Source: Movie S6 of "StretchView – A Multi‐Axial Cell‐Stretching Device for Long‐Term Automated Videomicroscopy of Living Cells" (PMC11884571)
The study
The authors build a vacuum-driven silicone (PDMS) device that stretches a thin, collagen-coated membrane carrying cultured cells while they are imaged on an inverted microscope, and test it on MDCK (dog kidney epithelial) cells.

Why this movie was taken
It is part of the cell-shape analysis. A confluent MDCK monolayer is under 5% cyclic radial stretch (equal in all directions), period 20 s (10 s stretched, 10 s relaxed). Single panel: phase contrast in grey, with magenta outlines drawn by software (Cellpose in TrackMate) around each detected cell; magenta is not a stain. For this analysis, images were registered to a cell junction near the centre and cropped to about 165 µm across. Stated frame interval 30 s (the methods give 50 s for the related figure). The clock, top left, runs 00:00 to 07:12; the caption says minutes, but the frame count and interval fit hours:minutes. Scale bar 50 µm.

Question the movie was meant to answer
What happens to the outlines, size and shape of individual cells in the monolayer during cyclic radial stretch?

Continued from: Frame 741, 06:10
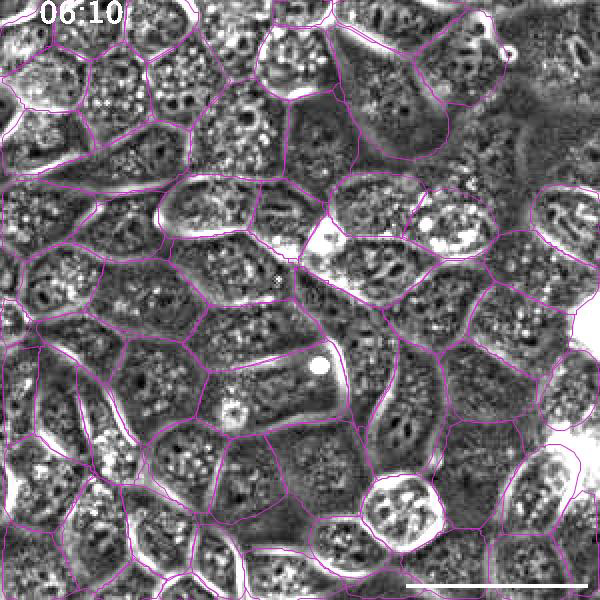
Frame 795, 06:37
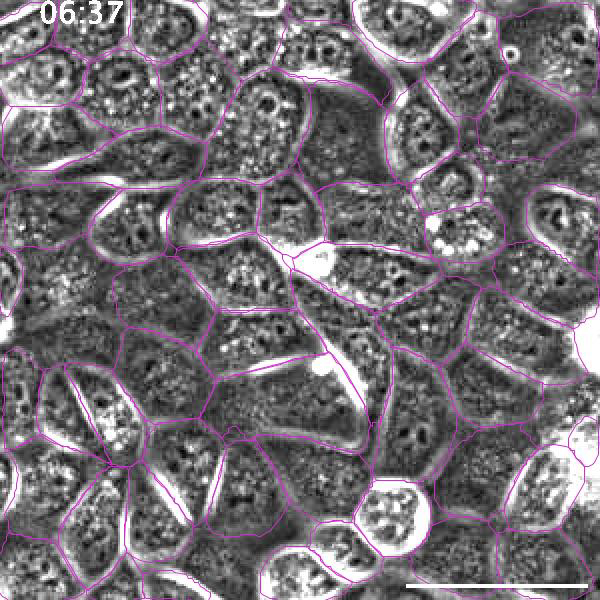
The flat teardrop cell above the central cell withdraws, and its neighbours take up the space. It is still long at 06:19, then pulls in its upper tail by 06:24, shortening from about 44 to 27 µm and gaining a halo; its earlier advance was therefore temporary. The thin dark cell on its left spreads toward it, keeping a shared border. Cortical contraction and neighbour pull probably drive this. In the dark upper-right space, two outlined cells with nuclear texture now appear, further weakening the gap reading.

At the central division site, the cells above the bright body extend their mutual contact from a few micrometres to about 12 µm, displacing the body downward. Neighbours are remaking contact around it, although the body persists.

Above the granule-filled cell of the compact pair, a small cell becomes distinct by 06:28. Contraction of the thin granular cell there seems likelier than division. The lower-centre cell stays rounded, undivided. Missing left-hand outlines reflect flattening and faint borders.

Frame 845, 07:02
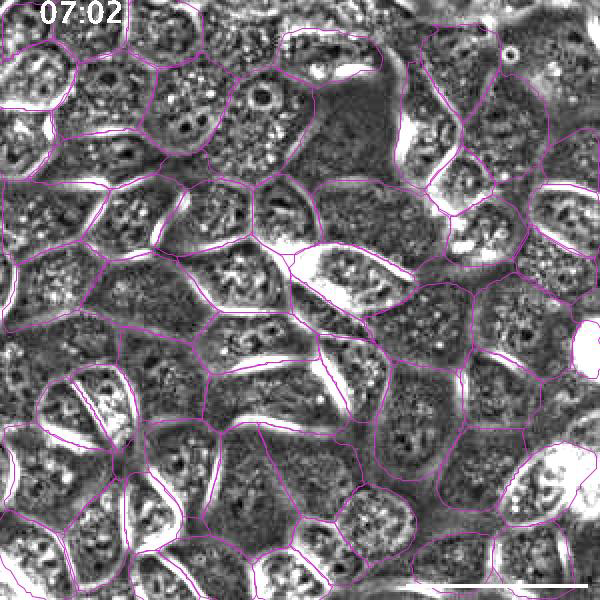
The lower-centre cell reverses its second rounding without dividing: its thick halo persists at 06:46, is mostly gone by 06:50, and granular cytoplasm remains. This again disfavours mitosis. Its outlined width stays near 22 µm, so relaxed cortical tension probably lowered its height, though thin margins could extend beyond the outline.

Around it, the tall cell above pulls in its lower tip between 06:54 and 06:58, and the dark cell to its right also withdraws. A smooth strip several micrometres wide separates them, either thin lamellae or a small opening. A smaller dark patch appears where several cells had met at the lower left.

At the central division site, the central cell contracts into a brighter lens and its outline takes in the dark-centred body. The body may be hidden by the halo, overlapped or engulfed; phase contrast cannot decide. The elongated cell below gains an internal border without rounding, probably one revealed rather than a division.

Above, the teardrop cell lengthens again to roughly 34 µm, so its withdrawal was temporary too.

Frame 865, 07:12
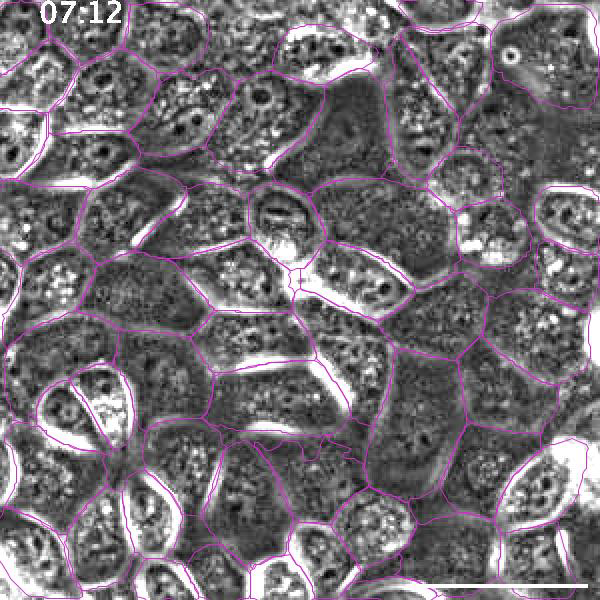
The monolayer closes openings at its margins by spreading as the movie ends, so reversible remodelling continues to the last frame. The tall cell above the lower-centre cell pushes its lower tip back down as the dark cell below spreads, largely filling the strip that had opened. To the right of the central cell, a broad flat cell reaches a dark neighbour: fine streaks cross the space by about 07:07, and a bright shared border appears by 07:10. Lamellipodial spreading and new adhesion are probable. Above, the teardrop cell lengthens to about 40 µm and loses its halo.

The cell just above the central division site becomes rounder, with a dark bar about 8 µm long across it. The bar has been present, little changed, since about 06:10, so an elongated nucleolus is likelier than a metaphase plate, and no division follows.

The central cell's halo thins abruptly after 07:10. Bright material remains at the cell corner, so the body's fate stays unresolved. Overall, individual shapes fluctuate asynchronously around a largely continuous layer; without an unstretched control, stretch cannot be named as the cause.

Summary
MDCK cells share junctions and grip the collagen-coated membrane, so each 5% radial stretch should load every cell through its base and neighbours. What accumulates over 7 h is local: a cell rounds and grows taller, shown by a stronger phase halo, while its neighbours spread. Most such changes reverse. The round central cell flattens by 00:42, and a granular cell low on the left that rounds by 03:10 is polygonal again by 03:43. Contacts also remodel: right of centre, a border lengthens to about 14 µm by 02:13, shortens to 5 µm at 03:10, then recovers to 8 µm. Cells also divide: one at the lower edge (03:48–03:55), one at the left edge (04:14–04:18), and probably one at the centre (04:13–04:17), each with dark bars or arcs moving apart, then a strong halo or bright contraction. The left-edge daughter is a polygon by 05:17. From 04:53 dark, thin areas appear at upper right, later partly covered by spreading cells. Fluctuating actomyosin tension and adhesion probably drive the reversible changes, but neither was labelled.

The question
Partly. Individual outlines change size and shape continually and out of step, with cells rounding, elongating, spreading, dividing and sometimes changing contacts, while the layer stays largely continuous. Comparing 00:00, 01:46, 04:09, 05:30 and 07:12 shows this, without obvious common alignment, as expected for radial stretch, though I measured no orientations. The movie does not show that stretch causes the changes, since it has no unstretched control. The expected area change of about 10% per cycle was not resolved either, because frames were compared minutes apart without knowing their stretch phase. Outlines that merge, split or vanish (upper left, 01:46 and 04:09) make some area jumps unreliable, whereas the drop in the left-edge outline from about 440 to 130 µm² (04:09–04:22) is a real division.

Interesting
1. Cells repeatedly round and re-spread without dividing; the lower-centre cell does so twice (05:17–07:02). By contrast, the cells that divide are broad or flat, and the strong halo comes as they split. Rounding alone is thus a poor sign of mitosis here. I am confident of both patterns, not of their cause. Myosin and DNA reporters, with and without stretch and with a ROCK inhibitor, would test it.

2. The central cell's chromosome-like bars separate (04:13–04:17), then its lower half contracts and breaks into bright streaks. A small flat cell and a dark-centred body later lie there (05:05–05:30). They could be unequal daughters, or one daughter may be dying. I am moderately sure of the division, unsure of the daughters' fate. A DNA reporter, caspase reporter and confocal sections would distinguish these.

3. The border right of centre lengthens, shortens and lengthens again (02:13–03:43), suggesting that neighbour exchange can stall or reverse. Confidence is moderate because outlines flicker there. E-cadherin and ZO-1 imaging, phase-locked to stretch, would show whether the junction truly forms and whether strain drives it.

